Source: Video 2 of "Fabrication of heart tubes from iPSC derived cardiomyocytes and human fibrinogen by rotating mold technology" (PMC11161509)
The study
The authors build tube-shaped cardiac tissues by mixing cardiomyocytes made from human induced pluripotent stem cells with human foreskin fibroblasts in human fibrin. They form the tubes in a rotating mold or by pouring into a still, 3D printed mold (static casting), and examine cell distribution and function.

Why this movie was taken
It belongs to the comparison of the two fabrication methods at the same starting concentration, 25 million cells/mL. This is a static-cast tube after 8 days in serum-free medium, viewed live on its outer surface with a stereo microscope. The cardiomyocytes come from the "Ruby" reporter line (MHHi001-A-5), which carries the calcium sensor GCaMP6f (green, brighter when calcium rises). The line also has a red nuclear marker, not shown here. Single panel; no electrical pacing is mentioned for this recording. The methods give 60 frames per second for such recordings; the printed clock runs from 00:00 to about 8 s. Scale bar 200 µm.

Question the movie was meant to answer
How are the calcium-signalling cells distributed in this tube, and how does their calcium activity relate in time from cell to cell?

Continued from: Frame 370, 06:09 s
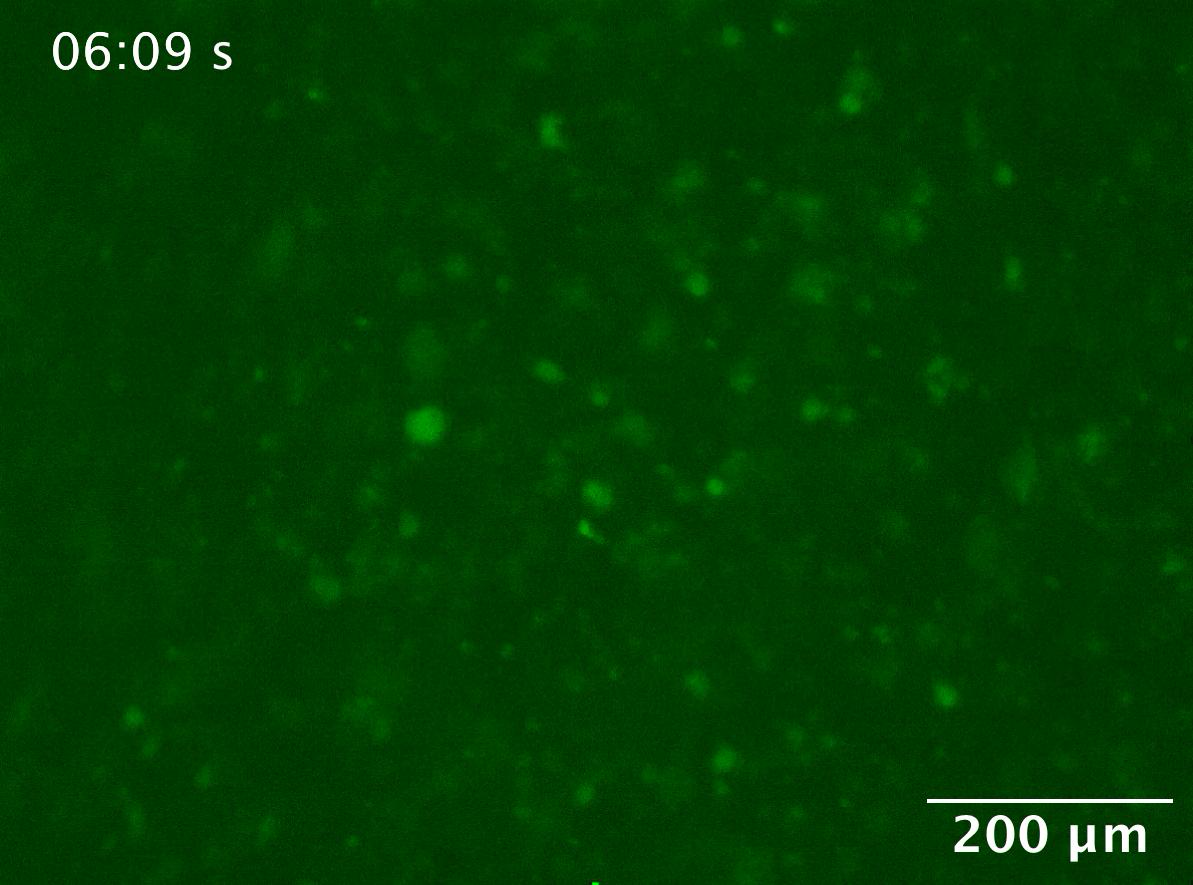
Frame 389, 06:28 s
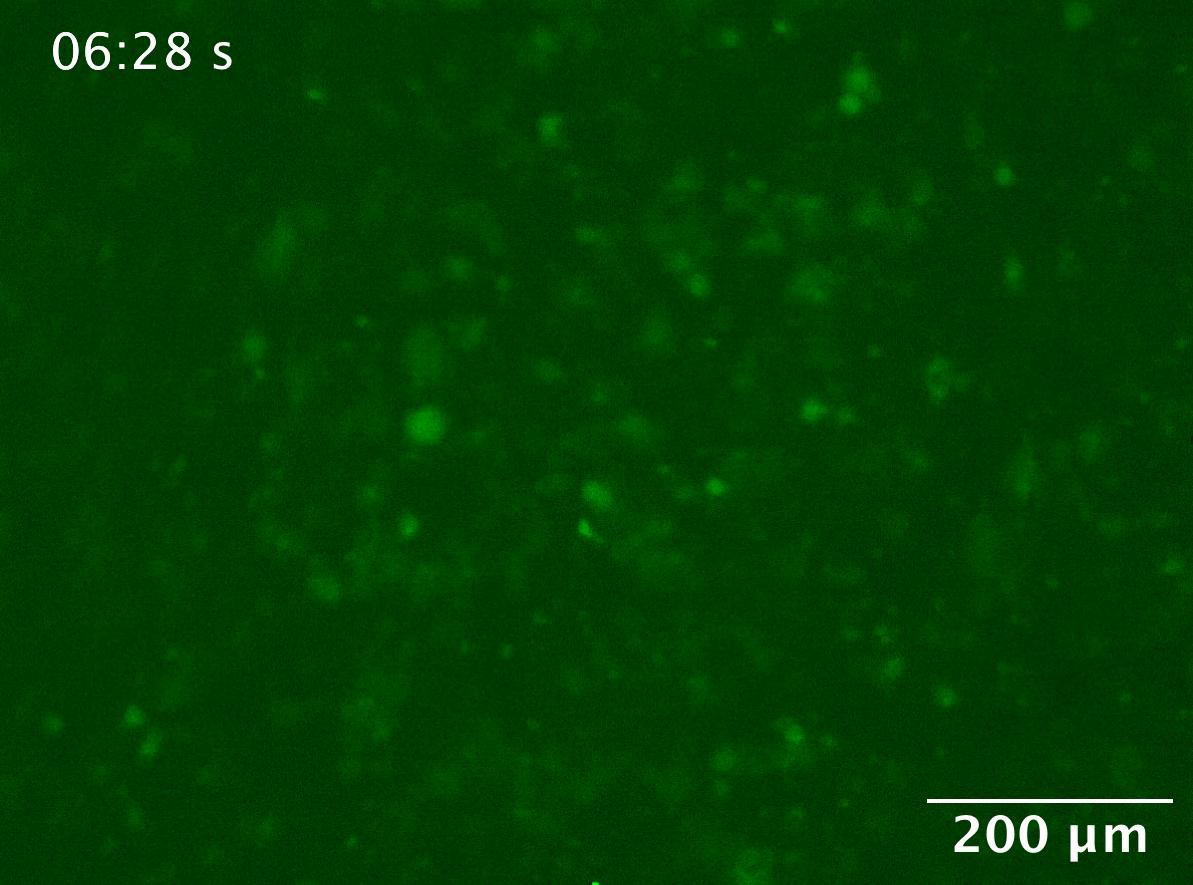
The cardiomyocytes exchange active sets again within about 0.3 s, and the sequence that lit upward from the centre now comes apart. Its next two members, which rose around 05:25–05:35, dim progressively and are down to about half or less by 06:22. The first, active since about 05:20, stays bright. Clearance does not follow the order of firing, which further weakens slow spread, although unequal SERCA or exchanger activity could also reorder recovery.

Several contacts again split. At the lower left, one cell fires by 06:22 about 27 µm from one that is already active and holds its level. At the upper right, a broad cell brightens above its nearly unchanged, adjoining partner. Toward the lower right, one cell clears as another about 50 µm away rises.

Several upper-central cells also start by 06:22, but this shared step reflects compression. The round cell left of centre is fading smoothly, with about four fifths of its rise left, so calcium is being removed slowly and is not held at a plateau. No wave appears.

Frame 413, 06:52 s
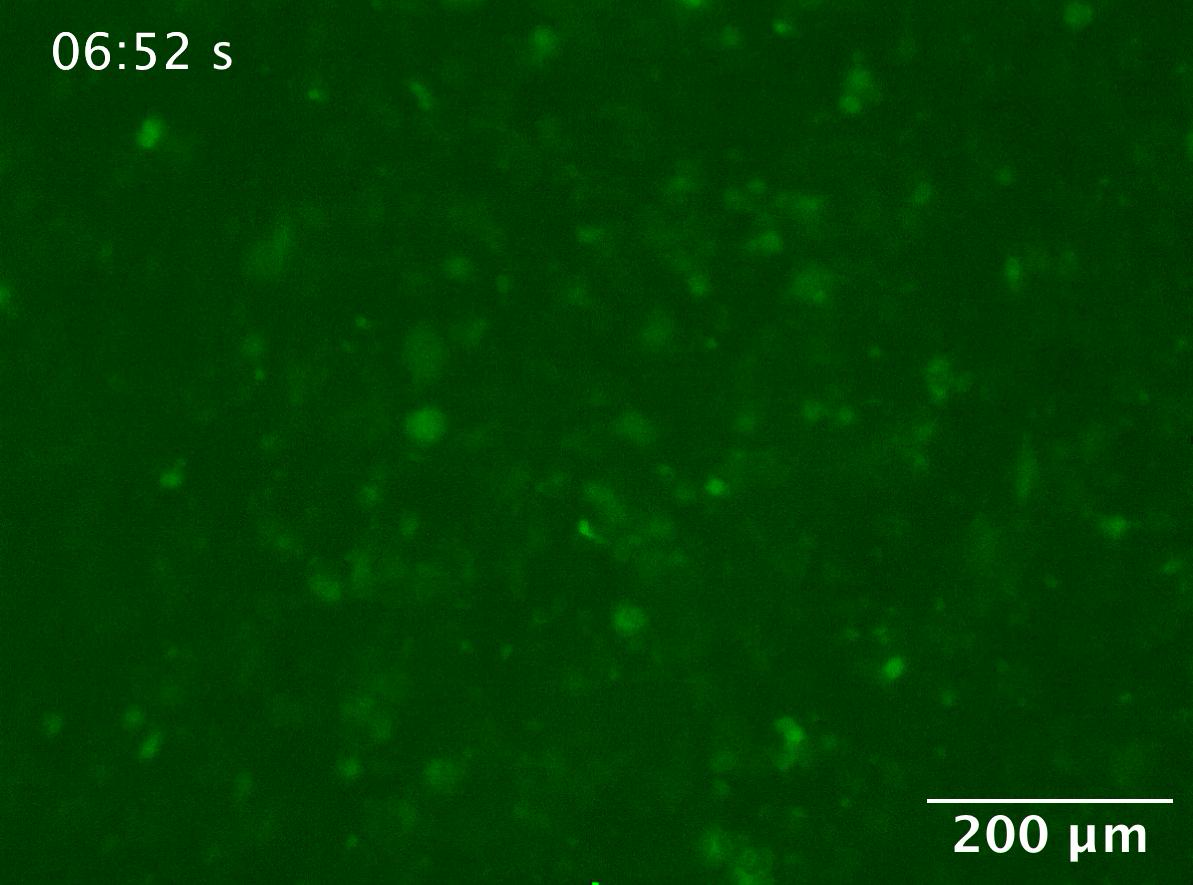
The cardiomyocytes exchange active sets again over 0.4 s, and one close pair keeps its pattern. Right of centre, the cell that rose near 06:03 drops around 06:40–06:52 while its partner 25 µm away hardly changes. Its transient of roughly 0.85 s at half-height matches the one begun near 03:58, so its own release and clearance timing repeats without engaging the neighbour.

The lower-right cluster, which fired near 01:06, lights its lobes together by 06:32, supporting a coupled island or one irregular cell. A compact cell about 100 µm away starts at nearly the same time but climbs slowly and is still near its peak at 06:52. It stayed dark during the cluster's first transient, so the shared start is probably coincidence. A lower-central cell rises more gradually from 06:32, and another ignites at upper left by 06:44.

The first cell of the former upward sequence clears mainly from 06:36 to 06:52, about 1.4 s after onset. The shared step at 06:44 reflects compression. The round cell left of centre goes on fading. No wave appears.

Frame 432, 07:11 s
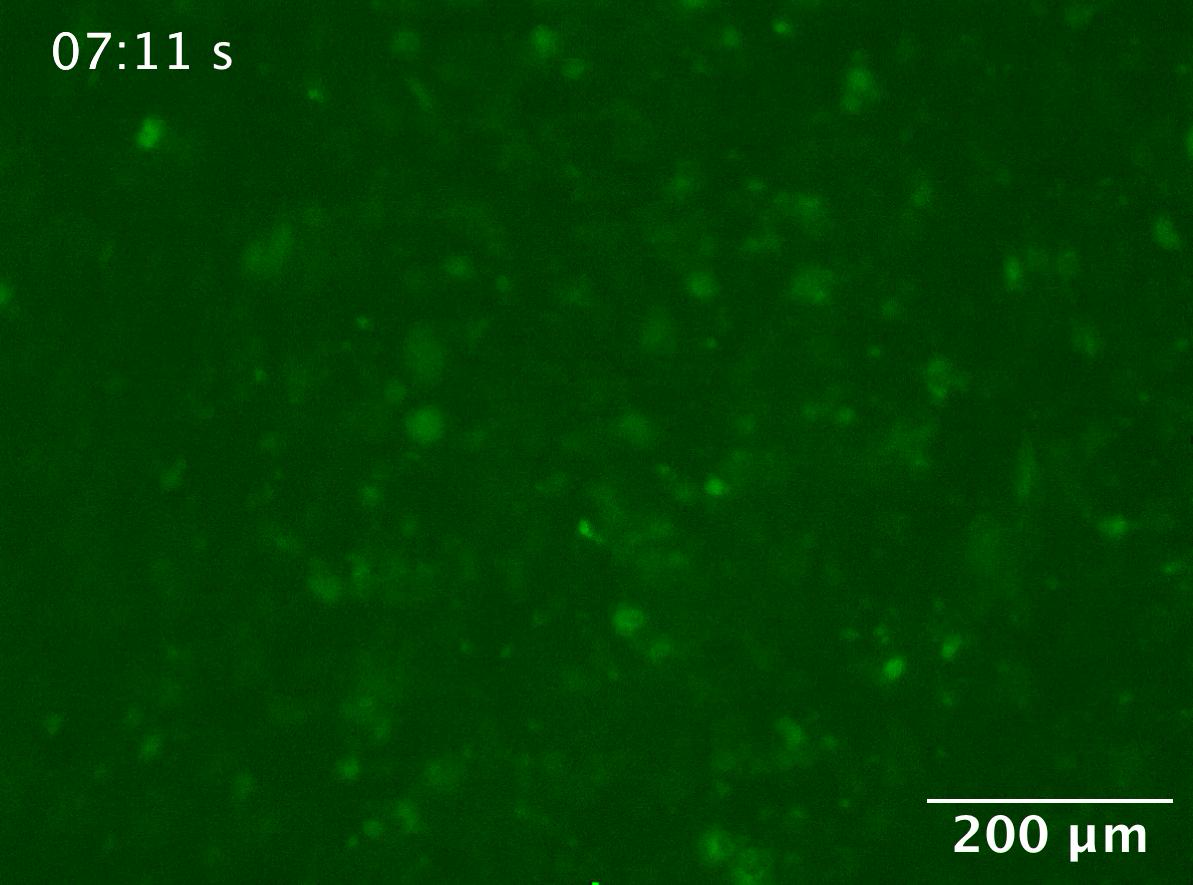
The cardiomyocytes exchange active sets again over about 0.3 s, and the lower-right cluster completes its second recorded transient. Its lobes dim together and are faint by 07:11. Both recorded transients last about 0.6 s at half-height and have nearly the same shape. Repeated joint rise and clearance supports a coupled island, although one irregular cell remains possible.

The compact cell about 100 µm away, which began rising with the cluster, stays bright, and another about 50 µm beyond it fires from 07:02. This outward order resembles spread, but the outer cell fired near 00:37, before the cluster's first transient, and the delays are too long for ordinary gap-junction conduction, so independent firing is likelier.

At the upper right, the lower of two adjoining cells clears while the upper dips only briefly and fires again by 07:11. The lower one has fired about every 2.7 s and the upper one much more often, so the two keep different rhythms despite touching.

Two adjoining lower-left bodies fade together, but they started about 0.5 s apart, so this is not a sign of coupling. A cell near the right edge ignites. The shared step at 07:02 reflects compression. The round cell left of centre is down to about half its peak rise, roughly 1.3 s after that peak, so its clearance is slow but continuous.

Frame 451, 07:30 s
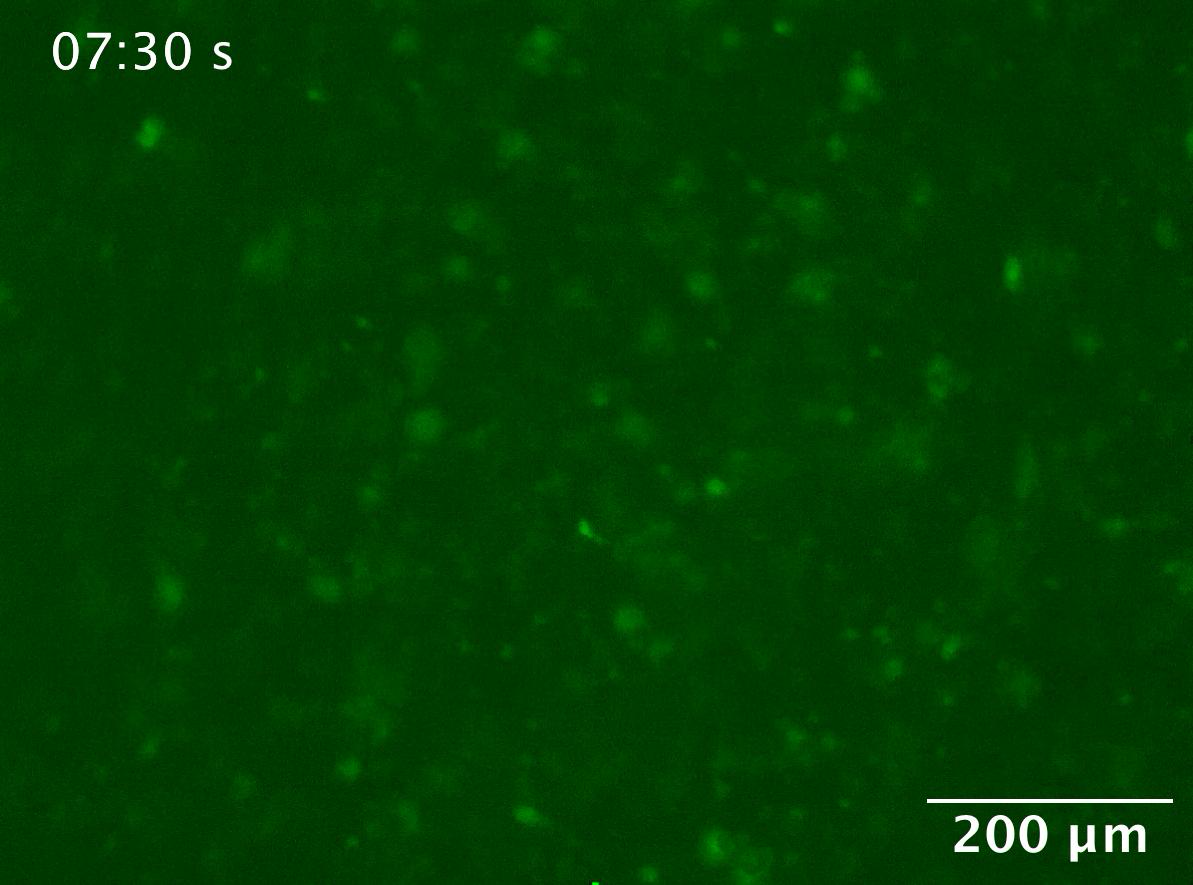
The cardiomyocytes exchange active sets again over about 0.3 s, and the apparent outward order beside the lower-right cluster breaks down further. The compact cell that started with the cluster clears mostly between 07:11 and 07:30, a transient of about 1 s at half-height, while the cell 50 µm beyond only begins to fade. The cluster itself was faint by 07:11, so each follows its own timing.

Left of the upper centre, the cell that was last to join the staggered firing of 02:37–03:00 fires again by 07:24, while the two that preceded it then stay dark. This argues strongly against one coupled group there.

At the upper right, a compact cell brightens by 07:24 as a body about 45 µm to its right fades. New transients begin at the left, upper centre, lower right and, by 07:30, lower centre. They are scattered, with no wave, and the shared step at 07:24 reflects compression.

The round cell left of centre keeps dimming and has about a third of its rise left, about 2.8 s after the rise began. A prolonged but self-terminating transient fits this better than permanent calcium overload.

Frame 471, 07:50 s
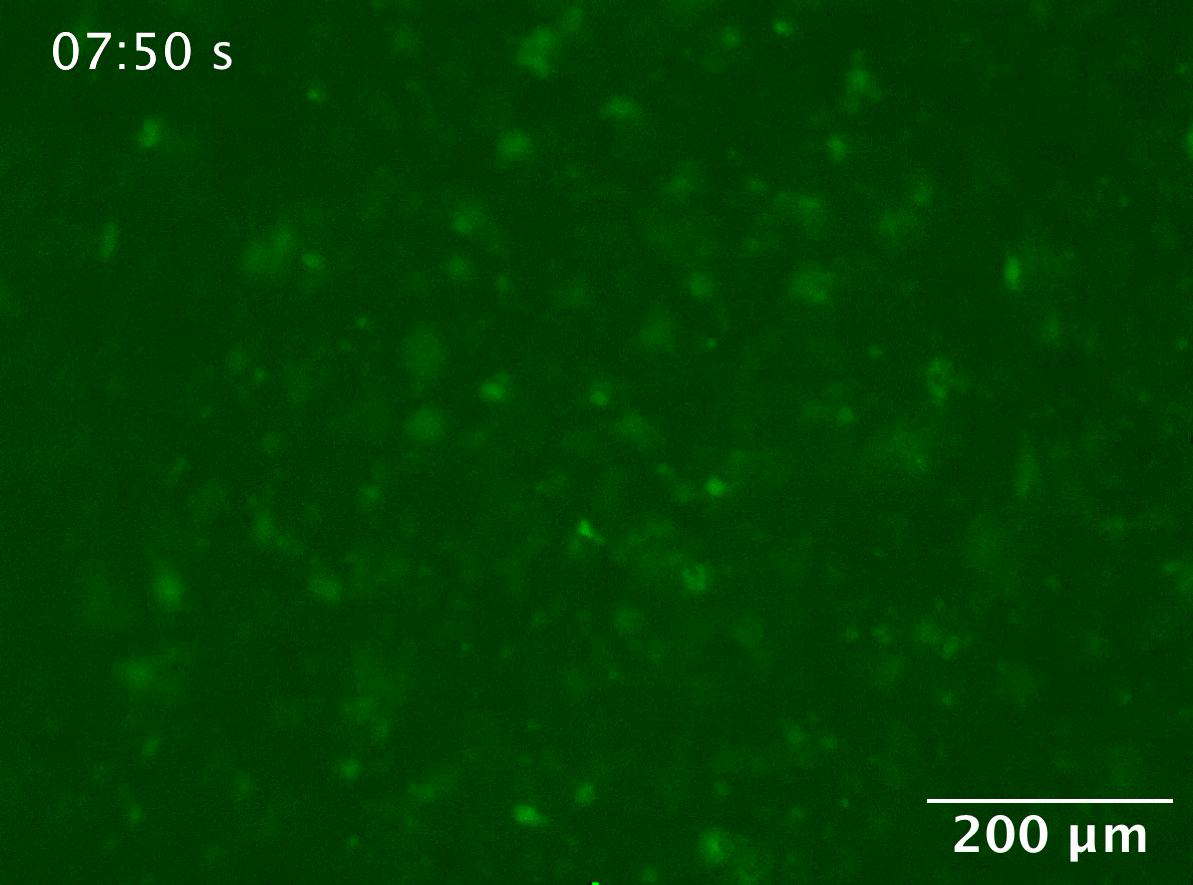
The cardiomyocytes exchange active sets once more over about 0.3 s, and near neighbours still keep different times. Left of centre, a compact cell fires by 07:43 and brightens further by 07:50, while the round cell about 65 µm away goes on dimming. The round cell has about a quarter of its rise left roughly 3 s after it began, so its clearance is slow. Below centre, a cell with a darker middle lights by 07:43 as one about 65 µm to its lower left fades. That dark middle may be a nucleus the sensor does not enter. This cell sits where the right-hand of two bodies faded together around 04:00, and the left-hand body stays dark, so those two are probably separate cells that need not fire together.

At the left, a small cell beside a broad, already bright body also starts by 07:43, and others follow at lower left, upper centre and upper right by 07:50. Several cells toward the right edge clear calcium meanwhile. The shared steps reflect compression, and no front joins these onsets.

Over nearly 8 s, no calcium wave has crossed this surface. The tissue behaves as scattered cells and perhaps a few small coupled islands, probably because gaps of fibrin and unlabelled fibroblasts limit cardiomyocyte contact.

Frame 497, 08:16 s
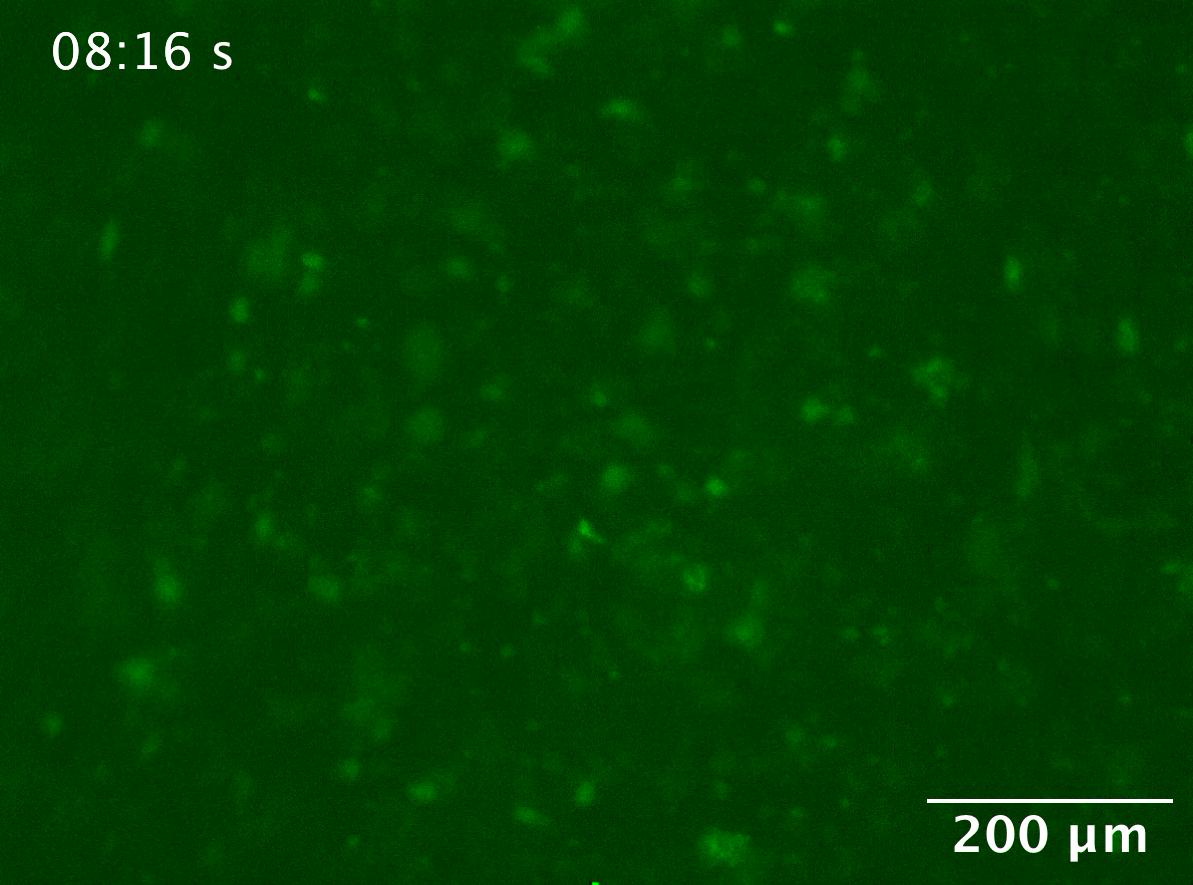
The cardiomyocytes exchange active sets again over about 0.45 s, and one cell now shows a regular pacemaker rhythm. Right of centre, a member of a close pair brightens by 08:03 while its partner 25 µm away hardly changes. The same cell rose near 02:00, 03:58 and 06:03, so it repeats every 2.0–2.1 s, about 30 beats per minute, without recruiting its neighbour. That neighbour has stayed at one level throughout and may be inactive.

The compact cell left of centre that fired by 07:43 clears mostly by 08:12. The round cell about 65 µm away has nearly returned to rest, with roughly a fifth of its rise left about 3.5 s after onset. At the upper centre, one body fades by 08:12 as another about 40 µm away brightens. A central cell about 50 µm from the steady elongated one also starts by 08:03; others follow at the left and far lower left by 08:12.

The shared steps reflect compression. No wave appears, so scattered cells with individual rhythms remain the best reading.

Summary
Cardiomyocytes in this fibrin wall cycle calcium without visible pacing. Release from the sarcoplasmic reticulum probably brightens GCaMP6f, and SERCA and the sodium-calcium exchanger probably clear the calcium afterward; the movie does not show these molecules. From 00:00 the labelled cells lie singly or in small groups, and throughout the recording some enter transients while others recover. Transients lasted about 0.8 s at half-height in the typical cell (most between 0.5 and 1.8 s), and cells that fired again did so after roughly 1.3–6 s, each on its own schedule.

A lower-right cluster lit as a unit near 01:06 and again near 06:32, each time clearing together in about 0.6 s, so it is probably a coupled island, or one irregular cell. A lower-central cell rose slowly from 01:17 to 01:56 and then cleared, with no measurable shortening. A round cell left of centre rose from about 04:40, peaked near 05:45 and faded smoothly to about a fifth of its peak by 08:16.

No wave crossed the field in over 8 s. An apparent upward sequence (05:20–05:52) broke up by 06:28. Shared brightness steps, roughly every 0.16 s, come from video compression; allowing for them, starts are no more clustered than chance.

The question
The active cardiomyocytes are scattered through the visible wall, often tens of micrometres apart, and their calcium activity is asynchronous: among nearly 150 active spots, the shared signal is no stronger than when their traces are shifted randomly in time. By contrast, in the rotating-mold tube of the same density at day 8 (Supplementary Video 3) nearly the whole field brightens and dims together. Two adjoining upper-right cells make the point best: the upper fired six times, the lower three, with mainly the upper bright at 02:16, the lower at 04:12, and both at 06:28.

Individual cells can be regular. A compact cell right of centre rose near 02:00, 03:58, 06:03 and 08:03, every 2.0–2.1 s, while others repeat at different intervals. The movie answers only partly for distribution and coupling, because quiescent or deep cells may be missed.

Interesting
1. Touching or nearly touching cardiomyocytes can fire separately (upper right, about 23 µm between centres; also two cells about 30 µm apart right of centre near 03:16). They may lack functional gap junctions, which are sparse in iPSC-derived cardiomyocytes [PMC9031673], or lie at different depths. I am fairly sure of the separate timing, much less of the cause. Connexin-43 staining with confocal imaging, dye transfer, or pacing one cell would test this.

2. The round cell left of centre took more than 1 s to reach its peak and more than 2 s to fade, a single transient about 2.1 s long at half-height. It may have prolonged calcium entry, slow clearance or injury. The slow time course is clear; the mechanism is a guess. Longer recordings, a voltage dye and a viability dye, with SERCA or exchanger inhibition in comparable cells, could separate these.

3. Several bodies, including the elongated central one, stay steadily bright throughout. They may be quiescent, calcium-overloaded, damaged, or autofluorescent rather than healthy cardiomyocytes. The persistence is clear, but their identity is open. Reporter-negative controls, the line's nuclear marker, viability staining and a caffeine challenge would help.

